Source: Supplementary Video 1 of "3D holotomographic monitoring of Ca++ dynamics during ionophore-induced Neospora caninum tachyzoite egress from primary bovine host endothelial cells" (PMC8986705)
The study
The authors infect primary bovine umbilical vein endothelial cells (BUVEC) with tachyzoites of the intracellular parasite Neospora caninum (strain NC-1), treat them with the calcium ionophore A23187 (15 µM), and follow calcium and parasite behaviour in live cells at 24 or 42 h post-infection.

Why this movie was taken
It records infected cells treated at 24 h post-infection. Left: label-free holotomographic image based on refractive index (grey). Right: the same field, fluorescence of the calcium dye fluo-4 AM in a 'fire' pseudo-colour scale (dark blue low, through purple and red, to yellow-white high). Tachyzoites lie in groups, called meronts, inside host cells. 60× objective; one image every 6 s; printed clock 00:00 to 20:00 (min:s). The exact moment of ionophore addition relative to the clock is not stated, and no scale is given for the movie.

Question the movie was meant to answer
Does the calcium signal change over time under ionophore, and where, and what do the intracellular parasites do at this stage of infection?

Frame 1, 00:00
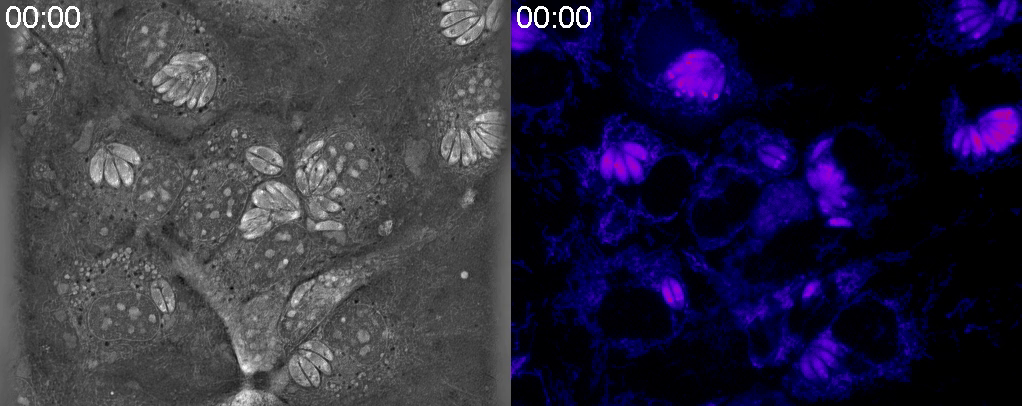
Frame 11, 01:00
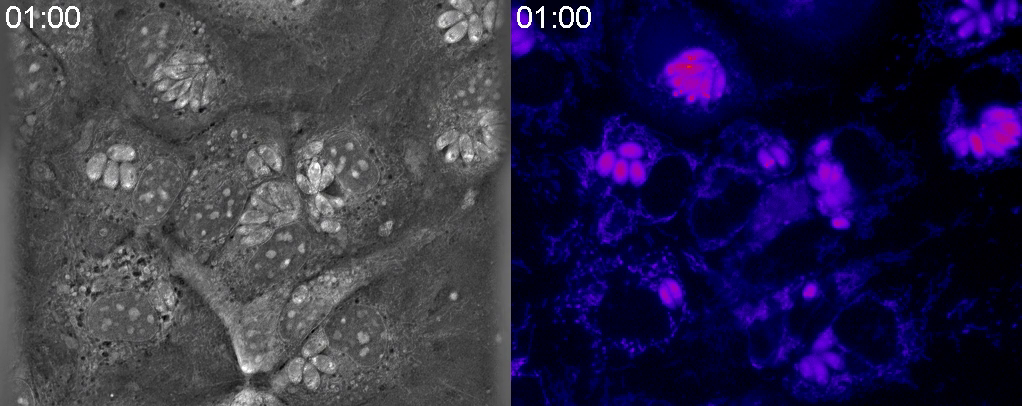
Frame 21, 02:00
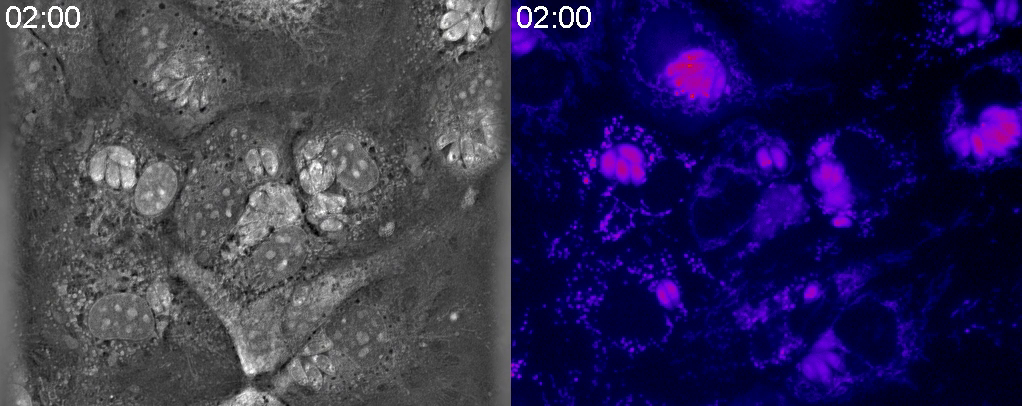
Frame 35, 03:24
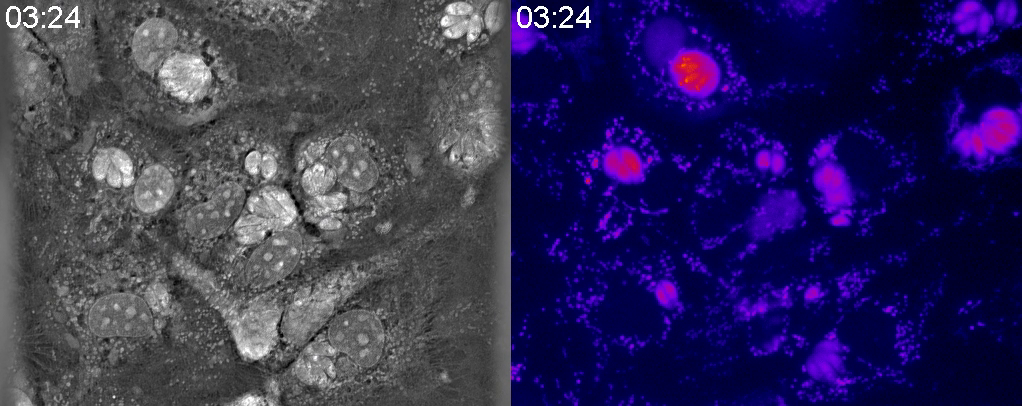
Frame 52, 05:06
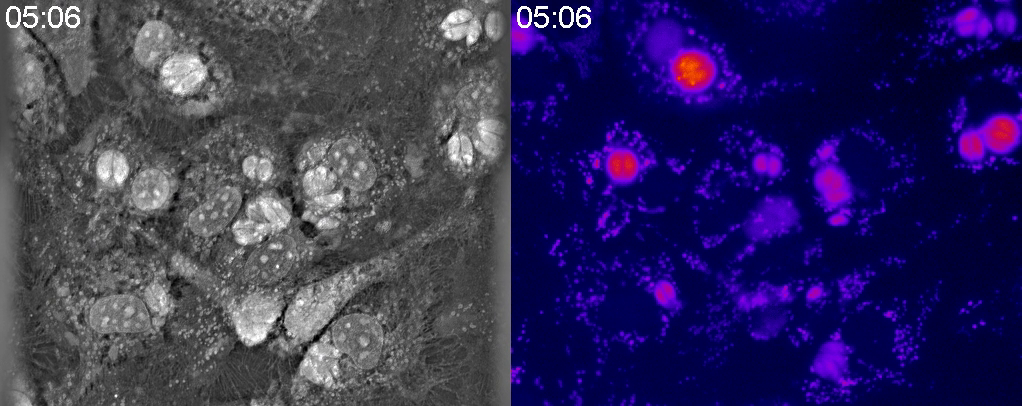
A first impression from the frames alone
One meront loosens into separate beads while the others compact. Most groups tighten into balls or rosettes. The corner group instead goes from a packed fan to several plump bodies with visible gaps by about 05:00-10:00, and stays separated to 20:00 in both channels. Inference: this vacuole may be at another stage, its vacuole may have swollen, or it may have begun an egress-like separation without leaving. It is the nearest thing here to the dispersal reported for later meronts.

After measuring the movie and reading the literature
Corner parasites splay early, then shrink, not scatter
In the corner group, four parasites shorten and fan apart within the first minute, as in 5 of the 6 groups that could be measured, and then the group shrinks without leaving its cell, so it is not a lone group beginning to escape.

What cannot be settled comes first: there is one 24 h field, with no untreated control, vacuole marker or tomograms, so cause and true 3D spacing are untested.

The first reader suspected that the upper-right meront loosens while the others tighten, perhaps as abortive egress. At full resolution the corner holds a fan of four tachyzoites and, already apart at 00:00, a two-parasite group. That doublet rounds into one ball, so one reported 'bead' was never part of the fan.

The fan opens, but early, between about 00:18 and 00:54. Three measurable parasites shorten from 38-42 to 29-31 px by 01:00, and the C-D distance goes from 12.5 to 18.6 px. The outline does not expand: convex hull 1619 px2 at the start, 1606 at 01:00, 769 at 20:00. This is rearrangement followed by shrinkage. C-D spacing ends at 16.8 px, so a modest lasting separation of that pair is real.

The corner is not alone. Over the first minute mean neighbour spacing rises in 5 of 6 measured meronts, most in the lower one (12.1 to 19.3 px). The mid-right meront does not change (14.4 to 14.3), and two larger meronts show no clear opening by eye. So the splay is common here but not universal. Areas also change in some meronts, falling in the right-edge and rising in the lower one, so shortening is not simply shape change at constant area. What is particular to the corner is that four bodies remain visible to the end. Lying flat in an average z-projection would explain it, but that is inferred; in late fluorescence they blur into a lobed mass. Drift is about 3 px or less, no frames repeat, and the corner's calcium course resembles its neighbours'.

At 42 h, in two independent fields, egress looks different: elongated parasites leave and spread beyond the original outline, although some small groups stay. The egress reading is not supported for the corner.

The paper reports no egress and little motility at 24 h. Fig 2A shows this field without comment on spacing, and Figs 1, 3 and Supplementary Fig 1 do not measure it. An unlabelled arrow near 40 s in Fig 2B leaves ionophore timing unclear: shortening is visible by 30 s.

The nearest known result is in Toxoplasma: A23187 collapses the actin network linking parasites within 10-60 s, before motility. A shared mechanism is only a suggestion. What is left is modest: several 24 h Neospora meronts open early and do not release parasites.

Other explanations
(1) Early or abortive egress specific to the corner: about 5%. For: opening within a minute. Against: no body leaves, hull shrinks, four other meronts open too; 42 h egress expands with elongated cells leaving.
(2) Vacuole swelling: about 3%. Against: hull constant then falling. Membrane unmarked, so only indirect.
(3) Tilt, focus or edge cropping as the whole story: about 12%. For: average z-projection (methods), RI contrast change near f16-f35, late overlap of A and B. Against: smooth rotation and shortening visible before f16 in both channels, and in meronts away from the edge. It probably shapes the late view; this cannot be tested without tomograms.
(4) More mature corner meront: about 5%. Only four parasites; larger top meront compacts. No stage marker.
(5) Handling or medium exchange, or host retraction, rather than calcium: cause is open and compatible with the main description. No control movie to exclude it.
Separate from these, reading group E as part of the fan is shown and explains part of the report.

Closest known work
PMC5375643 (opened, passages), nearest: in Toxoplasma, A23187 collapses the F-actin network linking parasites in a vacuole 10-60 s after addition, before motility and egress, 'freeing the parasites'. Same: ionophore, time scale, loosening. Differs: Toxoplasma at 36 h, actin imaged, egress follows; no body length or splay in the passages read.
PMC8986705 (opened, source): same movie; reports no egress and little motility at 24 h.
PMC6372287 (opened, passages): calcium-driven F-actin flux; its reference list names Monteiro 2001 on ionophore-induced shape changes in Toxoplasma (not opened, so shortening may already be described there).
PMC3510250 (opened, passages): delayed ionophore egress and ionophore-induced death; no matching vacuole shape in passages read.
Left as new: only that several 24 h Neospora meronts open and shorten without egress.

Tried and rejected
Stage drift or repeated frames, special calcium course, outline expansion: rejected. Universal splay: rejected, mid-right shows none and top and mid-left none by eye. Summed RI excess to separate tilt from condensation: 106633 at f1, 155992 at f21, 80716 at f201, indecisive as host granules enter the box. Weak segmentations: E, late B, mid-right (threshold-sensitive), right-edge f11 and f46; in a check the corner D outline at f1 absorbed a piece of E at looser thresholds, so a check lengths are preferred and the tight-threshold spacing still rises 12.1 to 17.7 px. Seeds were placed by hand with knowledge of the claim. No print match found in searches 21-26, 31, 32, which cover open titles and abstracts only.

